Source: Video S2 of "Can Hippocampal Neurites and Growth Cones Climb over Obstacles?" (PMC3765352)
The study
The authors grow dissociated hippocampal neurons from P2-P3 Wistar rats on soft transparent silicone (PDMS) moulded into parallel raised lines, 2 µm wide with a 4 µm period and 100, 300 or 600 nm high. They study how growth cones (the motile tips of neurites), their filopodia and neurites behave when physical steps are combined with a chemical gradient.

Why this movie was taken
It is a control on whether a chemical released near the cells can reach growth cones on raised lines, or is screened by the lines. A growth cone on 300 nm lines, 24 h after plating, is filmed for 5 min before and 5 min after exposure to a 100 nM gradient of Latrunculin A, an actin-depolymerising drug. Single transmitted-light view (probably DIC), no fluorescent marker; 60x, 1.42 NA oil objective. Images were taken every 30 s according to the caption, though the file holds more distinct frames than that predicts. No clock, scale bar or mark of drug onset is seen in the two frames checked; the 4 µm line period can serve as scale.

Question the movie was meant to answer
Does the growth cone's shape or movement, including its filopodia, change during the recording, and if so when and how?

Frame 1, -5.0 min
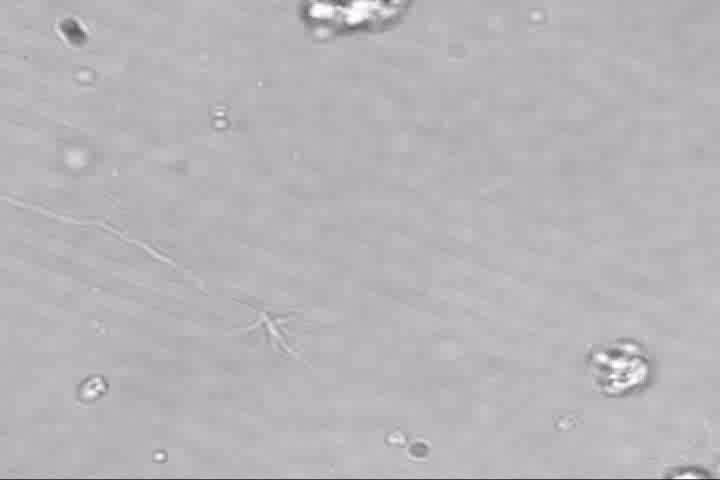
A hippocampal neuron, its soma out of view, has sent a neurite across the silicone, and the neurite ends in a growth cone, the motile tip that steers outgrowth. In growth cones generally, microtubules support the neurite shaft and reach into the central domain. At the front, actin bundles fill the filopodia and a branched actin network fills the lamellipodium. Filopodia lengthen when polymerisation at their tips outpaces retrograde flow of actin, and shorten when it does not, so they need a steady supply of actin monomer. Latrunculin A binds those monomers and starves assembly, so existing filaments turn over without being replaced. If the drug gets past the 300 nm lines, filopodia should lose motility, and then probably thin or retract, while the microtubule-rich shaft should outlast them.

Before the drug, this growth cone is spread and still has its actin-based protrusions: several thin filopodia splay from a compact centre, the most prominent pointing forward and others to the sides and slightly back. Little broad lamellipodium can be made out. The neurite appears to run slightly oblique to the faint ridges, so it is probably crossing some of them. The rounded, granular body ahead is probably an unspread or dying cell, with no neurite visible. One frame cannot show motility; the next five minutes supply that baseline.

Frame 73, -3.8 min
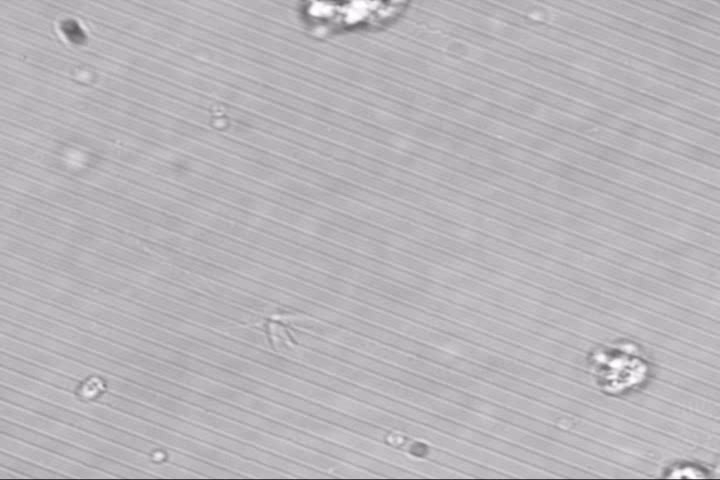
Before any drug, the growth cone is already remodelling its actin protrusions, so assembly and turnover are both working. Its forward bundle, nearly straight at first, bends within about half a minute, and by -3.8 min the front has become a fork of steep prongs with a fainter filopodium to one side. This probably reflects filopodia swinging, or bundles separating, as tip assembly competes with retrograde flow. The base hardly moves, so the cone is probing without clear net advance.

The focal plane has shifted to the ridges, so the shaft's disappearance is not retraction, and the apparent loss of the finest filopodia is uncertain; defocus alone would not easily turn a straight bundle into a bent, forked one. The cone stays visible at ridge level while the shaft does not, so part of the shaft may lie at another height. The sharper ridges support the earlier reading that the neurite crosses them obliquely; the steep prongs cross them too, so the 300 nm steps do not confine these protrusions.

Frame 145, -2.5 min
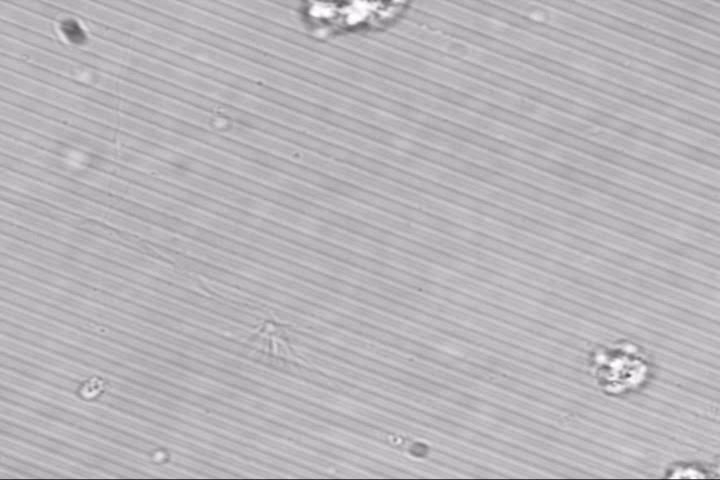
The growth cone keeps rebuilding its filopodia before the drug, so its actin supply is evidently still intact. The two-pronged fork gives way by -3.3 min to straighter forward prongs, and by -2.9 min to a fan of several thin filopodia radiating forward and sideways from a compact centre. Filopodia are probably pivoting at their bases and bundles splitting apart, perhaps with new ones assembling. Focus shifted again, however, so some may have been present but unseen. The fan then looks unchanged to -2.5 min, but this may be a repeated image rather than a pause.

The neurite reappears faintly behind the cone, confirming that it had not retracted; the fine filopodia may likewise have been hidden earlier. It runs obliquely across the ridges near the cone, and a fainter, steeper stretch farther back may be its continuation. The centre shifts only slightly, so the cone is exploring in several directions without clear net advance. This changing fan is the baseline against which Latrunculin must be judged.

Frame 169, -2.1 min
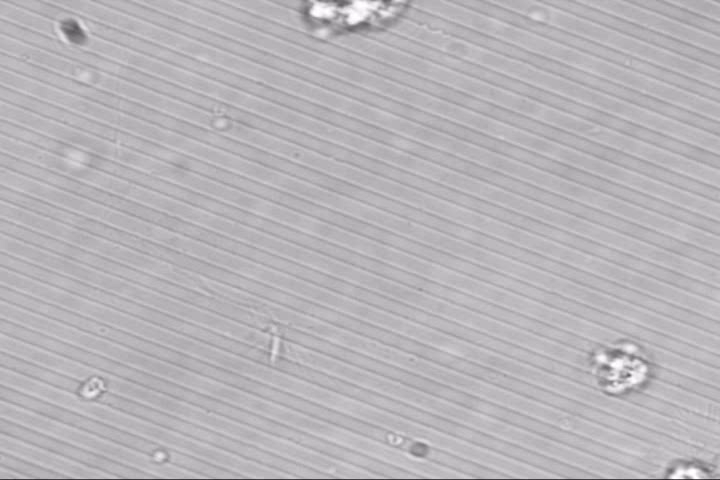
The growth cone now shows one stout, straight forward prong where several filopodia fanned out half a minute earlier, while its centre stays put. Because the prong lies along the fan's middle filopodia, neighbouring actin bundles have probably swung together or zippered side by side; a bundle lifting slightly off the silicone could also look thicker. Focus explains little of this, because the ridges and nearby debris look almost the same before and after the switch. Faint side filopodia persist, so the fan has not simply been withdrawn. The neurite shaft is as faint as before at this focal level, without evidence of withdrawal.

The switch is complete by -2.4 min and the prong then looks the same to -2.1 min. Since a new image comes only about every half minute, this hold is one exposure repeated, so the change took at most about 30 s and no pause can be inferred. Such rapid regrouping belongs to the untreated baseline, and any drug effect must exceed it. The prong still crosses the ridges steeply, so the steps are not aligning it.

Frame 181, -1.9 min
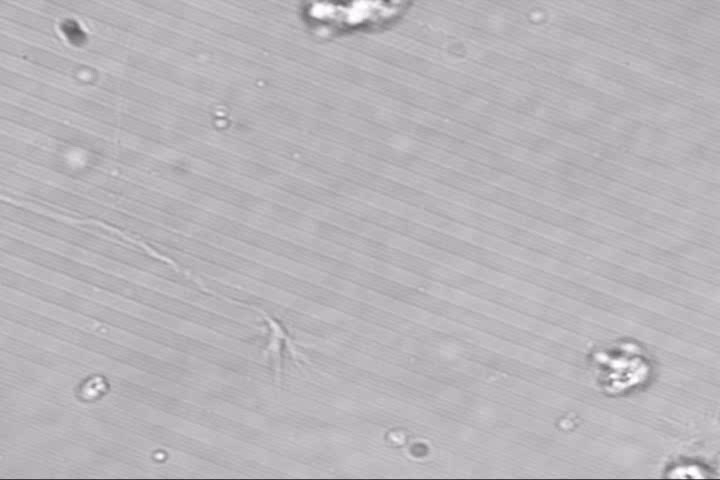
The growth cone again carries a fan of filopodia before the drug, so the actin bundles gathered into one stout prong have probably separated again or been joined by others that were hidden. Several thin filopodia splay forward and to both sides from the same compact centre, with the middle ones continuing the line of the former prong and reaching farther. This step, unlike the last, comes with a large change of focus from the ridges to the cell, so the longer tips do not demonstrate growth and part of the fan may only have come into view. The switch from fan to prong remains the better evidence for regrouping, because the focus hardly changed across it.

The neurite shaft is also intact and continuous up to the cone. Its path refines the earlier "oblique crossing": some stretches run nearly along the ridges, joined by steeper stretches that cross them, so the 300 nm steps may bias the shaft without trapping it. The cone shows no clear net advance.

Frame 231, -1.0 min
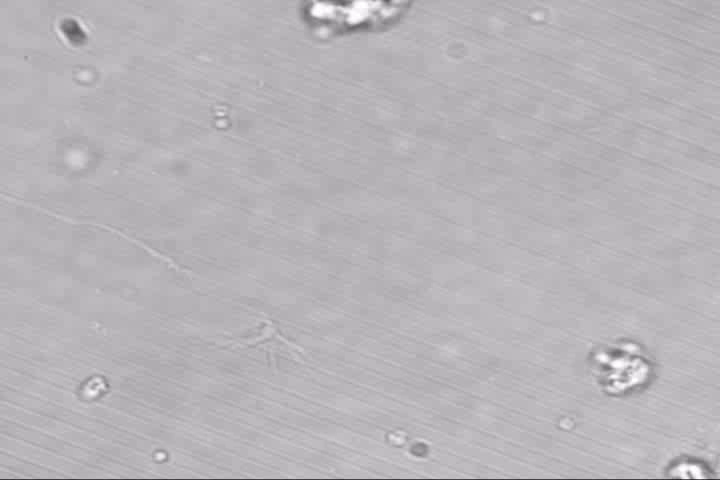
Before the drug, the growth cone redistributes its filopodia from a mostly forward fan to a wider, side-to-side spread. After holding its shape to -1.4 min, by -1.3 min it has long, thin protrusions reaching sideways from the centre on the flank that previously showed only short ones. The opposite-side filopodium persists, while the forward ones look thinner and reach slightly less far. Existing bundles probably pivoted at their bases, or new ones polymerised as forward ones shortened; filopodia in other growth cones can grow several micrometres in half a minute.

Focus changed in the same step, so the forward shortening and thinner centre are uncertain, as is the gap in the shaft behind the cone, which is not evidence of retraction. The long side filopodia, resolved at new angles, are harder to explain by focus alone. They cross the ridges obliquely, so the steps do not confine them. The spread then holds to -1.0 min, probably within one exposure, without clear advance.

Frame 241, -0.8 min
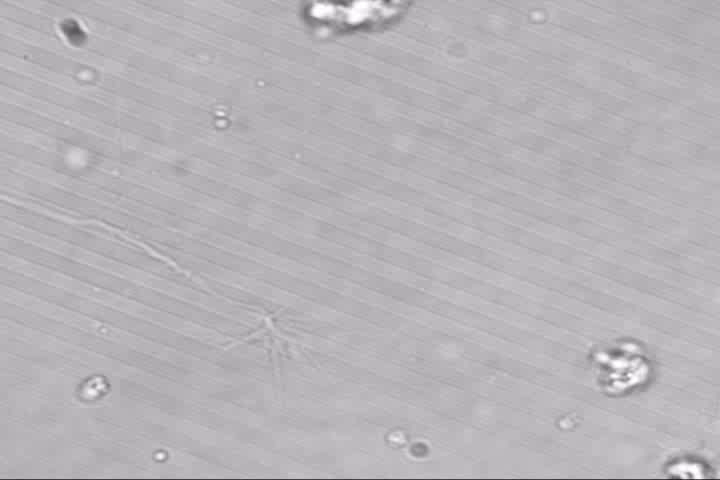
The growth cone, still before the drug, supports filopodia nearly all around its compact centre. Thin protrusions now radiate forward, to both flanks and slightly backward beside the shaft, so its actin bundles remain intact. The forward filopodium reaches clearly farther than at -1.0 min, and fine ones appear on the flank and rear. Some tips may have polymerised outward, but the focus changed at the same step and these faint tips could simply have been missed. The forward shortening I suggested at -1.0 min was therefore probably largely a focus effect. The filopodium on the opposite flank persists at a similar angle, and the centre does not advance, so the cone is sampling widely without net outgrowth.

The shaft is continuous up to the cone again, confirming that the gap was not retraction. Shaft, filopodia and ridges are now resolved together, which weakens my suggestion that part of the shaft lies at a different height. The forward filopodia still cross the ridges steeply, unconfined by them.

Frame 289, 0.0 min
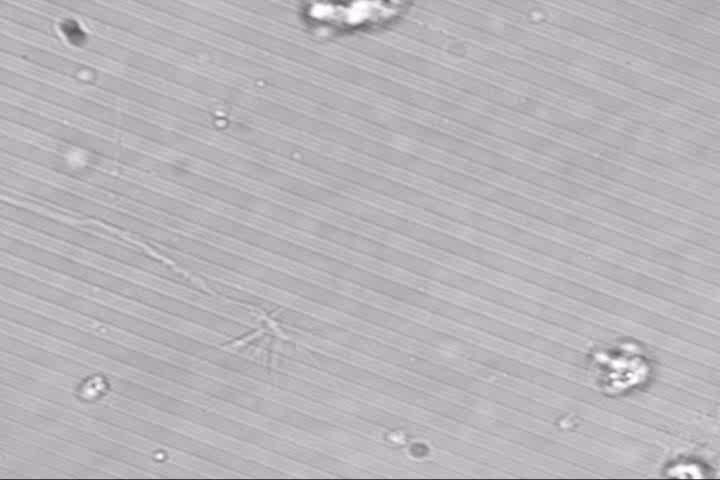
The growth cone enters the nominal drug onset with a living, actin-based fan, but its filopodia have changed arrangement. It holds its shape to about -0.4 min, then appears rearranged in the next image, about -0.3 min: the filopodium on one flank is thicker or better focused with its tip in nearly the same place, the centre has become a short oblique bar, and several short filopodia fill the sector between flank and front. The long forward filopodium is fainter but can still be traced nearly as far, while those on the other flank are shorter or harder to see. Bundles probably pivoted or assembled on one side while some on the other retracted. The ridges sharpen with the same image, so faint tips could be hidden, but a focus change would not easily add the new short filopodia.

The shaft remains visible while the ridges are sharp, further weakening the idea that it lies at another height. The cone makes no clear advance. Because this rearrangement occurs at or before the nominal onset, and no mark shows drug arrival, it should not be attributed to Latrunculin; later loss must be sustained across focus changes to count.

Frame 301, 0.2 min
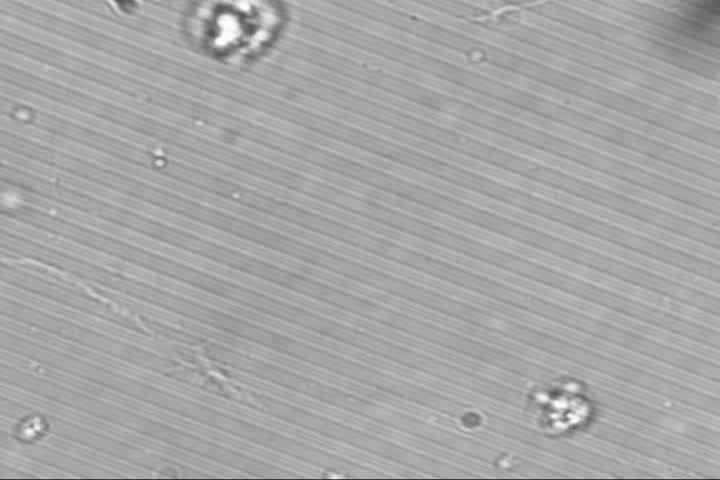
The preparation has probably just been moved for drug delivery, because the silicone, debris and cells all shift together by about 9 µm and a blurred dark shadow, likely an out-of-focus pipette, enters at the far corner. Most of the growth cone's apparent displacement is therefore not locomotion: the neurite shifts with the field and its bends are preserved. If this is the pipette, it marks delivery better than the nominal zero, but does not prove that Latrunculin has reached the cone.

The growth cone has rearranged since the previous image about half a minute earlier. The fan of steep forward filopodia can no longer be made out, the crisp flank filopodium has become faint, and a thin process now extends from the front roughly in line with the shaft. Bundles may have pivoted or shortened, but the ridges also gained contrast, so hidden tips could explain much of this. The faint gap between shaft and cone resembles earlier focus-related gaps. Handling, ordinary regrouping and a very early drug effect cannot be separated in this single step, so drug-induced collapse cannot be claimed.

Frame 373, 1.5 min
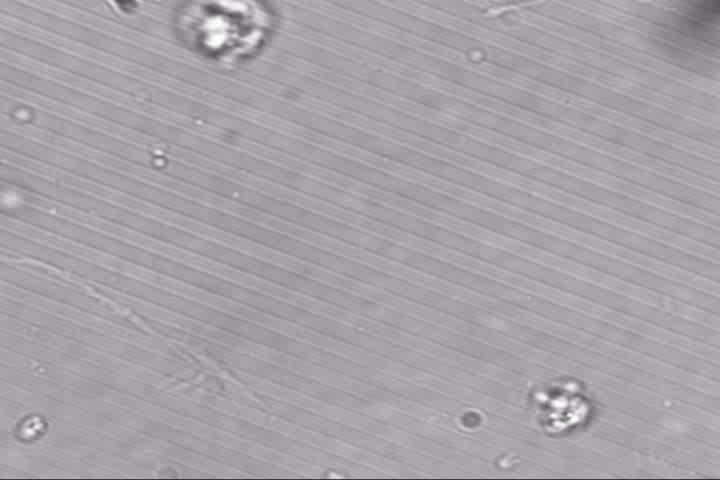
The growth cone still has filopodia more than a minute after the probable pipette appeared, so there is no collapse, but its centre looks less compact and its fan has been simplified. The short oblique bar has given way to a faint, nearly straight axis continuing from the shaft into a long forward process, with a few short prongs on one flank. One of these prongs ends close to where the flank filopodium ended before delivery, so that filopodium has probably persisted and was only hard to see. The steep forward filopodia that filled the sector between flank and front remain absent although the ridges have faded, so their loss is harder to blame on focus. Early loss of actin assembly could thin the cone this way, but so could ordinary bundle rearrangement.

The shaft again joins the cone, so the earlier gap was not retraction, and the forward tip shows no clear withdrawal. The neurite nearer the presumed pipette has drawn its end back by roughly 1 to 2 µm, perhaps an early response. The large rounded cell shifts by about 1 µm while nearby debris stays put, suggesting loose attachment, possibly with fluid flow.

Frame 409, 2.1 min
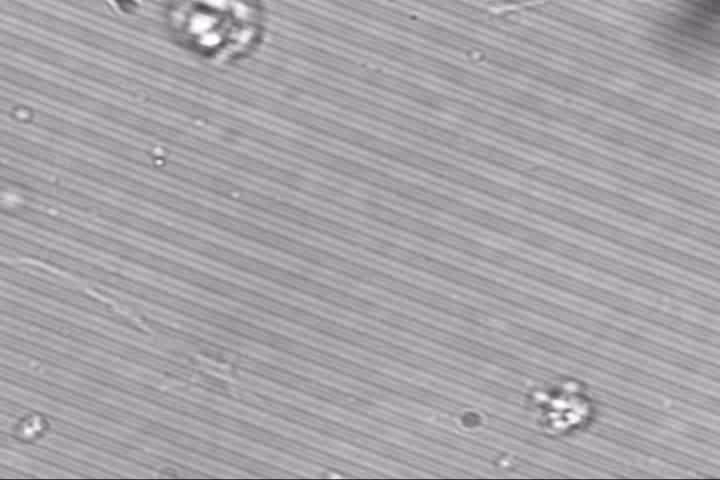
The growth cone may be losing its forward reach. At 1.8 min its long forward process can no longer be made out, leaving a short oblique bar at the centre with a few short prongs at the front and on one flank. Failing actin supply under Latrunculin would shorten filopodia this way, because filaments keep turning over without replacement. However, focus moved to the ridges at the same step, and such shifts have hidden fine tips before. The best evidence for real shortening is that forward protrusions stayed visible with sharp ridges at -3.8 and 0.2 min, but the process must stay absent when the cell refocuses.

The bar's return means the thinner centre I noted at 1.5 min was probably partly a focus effect. The shaft persists, with the familiar focus-related gap before the cone. The cone then looks the same to 2.1 min, probably within one exposure. The large rounded cell drifts a little farther, consistent with loose attachment.

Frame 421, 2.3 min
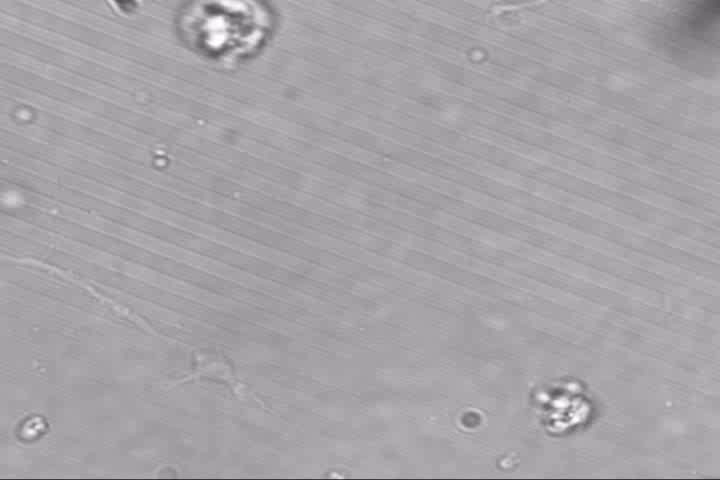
The growth cone has kept its forward reach more than two minutes after the probable pipette appeared, so Latrunculin has not yet collapsed it. With focus back on the cell and the ridges faded, a forward process is visible again beyond the front, with a small swelling partway along, and another process extends sideways and back from one flank to almost the same spot the flank filopodium reached before delivery. The loss of forward reach I suspected at 2.1 min fails its refocusing test and was probably mostly a focus effect.

The cone is not unchanged, though. Its centre is an angular patch of about 16 µm² (taking the ridge repeat as 4 µm), partly edged by a dark rim, perhaps thin membrane spread between protrusions. The fan of fine filopodia seen in the well-focused views at -1.9 and -0.8 min does not return, so that loss passes the refocusing test. Reduced actin assembly could simplify a cone this way, with the swelling perhaps left by a thinning process, but ordinary remodelling remains possible. The shaft is continuous up to the cone, with its bends preserved, so it has not retracted. The large rounded cell has moved partway back toward its earlier place, so it is rocking rather than steadily drifting.

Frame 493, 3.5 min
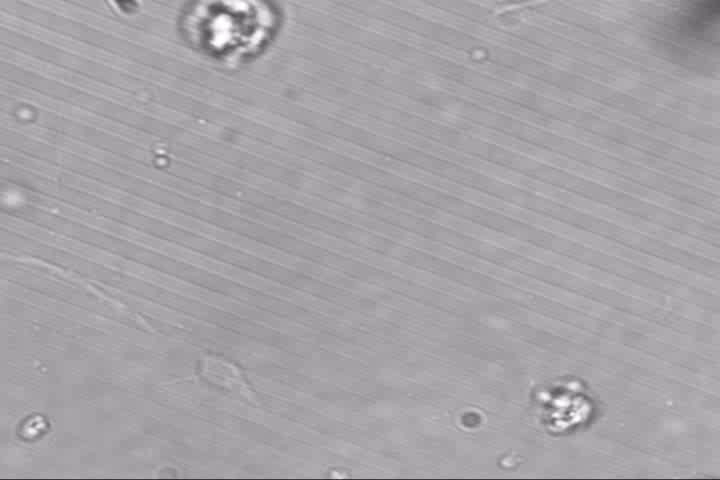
The growth cone changes from a centre with radiating protrusions to a flatter, simpler shape, more than three minutes after the probable pipette appeared. At 2.8 min the swelling on the forward process sits at the front edge, stands out more strongly and carries several short prongs. By 3.3 min those prongs are gone and the patch is a pale area enclosed by a nearly continuous rim that runs into a short, tapered forward process. The enclosed area has grown from about 16 to 21 µm², mainly forward, so the patch is spreading as spikes disappear. This strengthens my reading of thin membrane between protrusions, although curved filopodia enclosing bare silicone could look similar. The flank filopodium fades but still ends at about the same spot.

If Latrunculin is limiting actin assembly, bundles would shorten and the cone would simplify like this. In sensory-neuron growth cones on glass, 100 nM Latrunculin A collapsed moving filopodia, and an example cone showed no motion after 3.5 min [PMC2034605], a similar delay. The ridges sharpen slightly at the same step, so fine tips could be missed, but the enclosed outline is harder to attribute to focus. Ordinary remodelling is still possible. The shaft's gap is the familiar focus-related one, and the unchanged shape to 3.5 min is one exposure.

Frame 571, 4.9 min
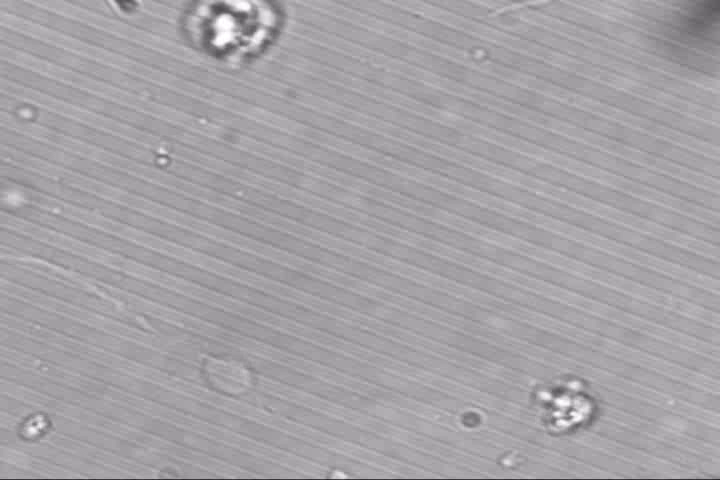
The growth cone has probably lost most of its actin-bundle support: its spiky, angular form is now a smooth, rounded patch of thin membrane. The patch does not shrink as the spikes go. Its rim encloses about 23 µm² at 3.8 min, 25 at 4.4 min and 28 at 4.9 min, up from about 21 µm², at every focal level. The flank filopodium cannot be seen at 3.8 min, and with focus back on the cell at 4.4 to 4.7 min only a faint, shorter trace of it remains, so it has weakened without clearly vanishing. The closed rim makes bare silicone between curved filopodia unlikely.

The forward process is not seen at 3.8 min but returns, thin and tapered, from a lens-shaped cone at 4.4 min, its tip close to where it was at 2.3 min. It looks shorter partly because the patch has spread toward it. By 4.9 min only a faint fragment can be made out ahead, though sharper ridges may hide the link. With bundles no longer pushing or pulling on the edge, membrane tension would round it and the cone could flatten.

No such outline appeared before the drug, so Latrunculin probably reached the cone past the ridges. Without an untreated parallel, spontaneous remodelling remains possible. The shaft keeps its bends and has not retracted.

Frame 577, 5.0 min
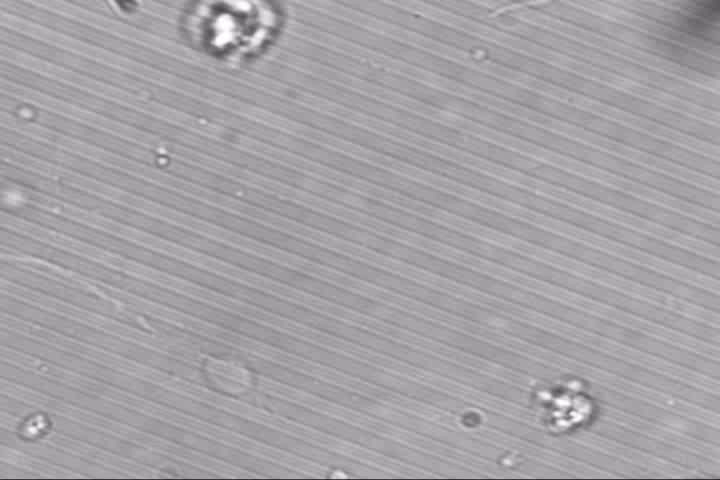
The growth cone ends the recording rounded and largely without filopodia, but still attached to the silicone. The view from 4.9 to 5.0 min is one exposure, so it cannot show whether the cone still moves. A faint line seems to run from its front to the fragment ahead, so a thin remnant of the forward process probably persists.

Across the movie, the cone changed from regrouping several filopodia to a simpler form. It lost its steep forward fan around the time the probable pipette appeared, and from about 3.3 min it became a rimmed patch that went on widening while its remaining processes thinned. This is loss of spikes with flattening rather than shrinkage of the whole cone. That fits Latrunculin starving actin assembly and suggests that 300 nm lines did not screen the drug, though one cone without an untreated parallel cannot exclude spontaneous remodelling. The shaft keeps its bends, probably held by microtubules and adhesion, and its gap before the cone resembles earlier focus-related gaps.

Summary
A growth cone explores with filopodia, actin bundles whose length depends on assembly at their tips outpacing turnover and retrograde flow. Latrunculin A binds actin monomer, so bundles should shrink while the microtubule-rich shaft persists. From -5.0 to 0.0 min this growth cone kept a compact centre and splayed filopodia forward, sideways and backward in changing arrangements without clear advance. Focus shifts explain part of that variation, but the gathering of a fan into one prong by -2.4 min came with almost no focus change and was probably real. The filopodia crossed the 300 nm ridges freely.

At about 0.2 min the field moved by about 9 µm and a probable pipette appeared. The steep forward fan was no longer seen, and did not return when focus came back to the cell at 2.3 min, when a forward process and a flank filopodium remained around an angular patch of about 16 µm². By 3.3 min the patch had a nearly continuous rim, and it widened to about 28 µm² by 4.9 min while its processes thinned to faint remnants. Failing actin assembly would produce this loss of spikes. Much of the shaft kept its bends, with no clear retraction.

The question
Yes, the growth cone's shape changes, but the movie answers only partly. Before the drug, its filopodia rearrange around a nearly stationary centre (-5.0, -2.4, -1.9, 0.0 min). The fan goes around 0.2 min, but handling or ordinary regrouping could explain that step. The cone keeps long processes to 2.3 min, then changes most clearly from about 3.3 min and ends rounded and largely without filopodia (4.9 min). The strongest evidence is the smooth, rimmed, widening patch, present at every focal level and never seen before the drug. The timing resembles sensory-neuron growth cones on glass, where 100 nM Latrunculin A collapsed moving filopodia and an example cone showed no motion after 3.5 min [PMC2034605]. Motility probably falls too, but one new image every half minute and shifting focus prevent a reliable measurement. The result suggests that 300 nm ridges did not screen Latrunculin. One cone, with drug arrival unmarked and no vehicle control, cannot prove it. In the sampled frames of the study's netrin recording, a growth cone beside a similar pipette kept putting out filopodia without forming such a patch, but its ridges were 100 nm high, so it is only a partial comparison.

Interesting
First, the cone loses its spikes but leaves a smooth membrane patch that enlarges by more than half and spans more than one ridge, rather than withdrawing. Losing the bundles and their inward pull may let the membrane flatten while adhesions hold it. I am fairly confident of the shape, less so of the cause. Imaging membrane, F-actin and paxillin together, with drug or vehicle, would test this.

Second, the shaft alternates between stretches nearly along the ridges and steeper crossings, while filopodia cross steeply throughout. Ridges may bias the stiffer shaft more than the probing tips. On laminin-coated lines, thick aligned filopodia are stable while thin unaligned ones scan sideways [PMC3012734]. Confidence is low from one neurite; angle distributions on flat and ridged silicone would test it.

Third, a swelling on the forward process at 2.3 min stands out more at 2.8 min, with short prongs at the front edge, and is indistinct by 3.3 min as the patch spreads forward. It could be membrane or cytoplasm gathering as actin bundles fail and then merging into the patch, or ordinary transport. This is a guess; membrane and F-actin labels imaged in z-stacks would show whether actin thins around such swellings.

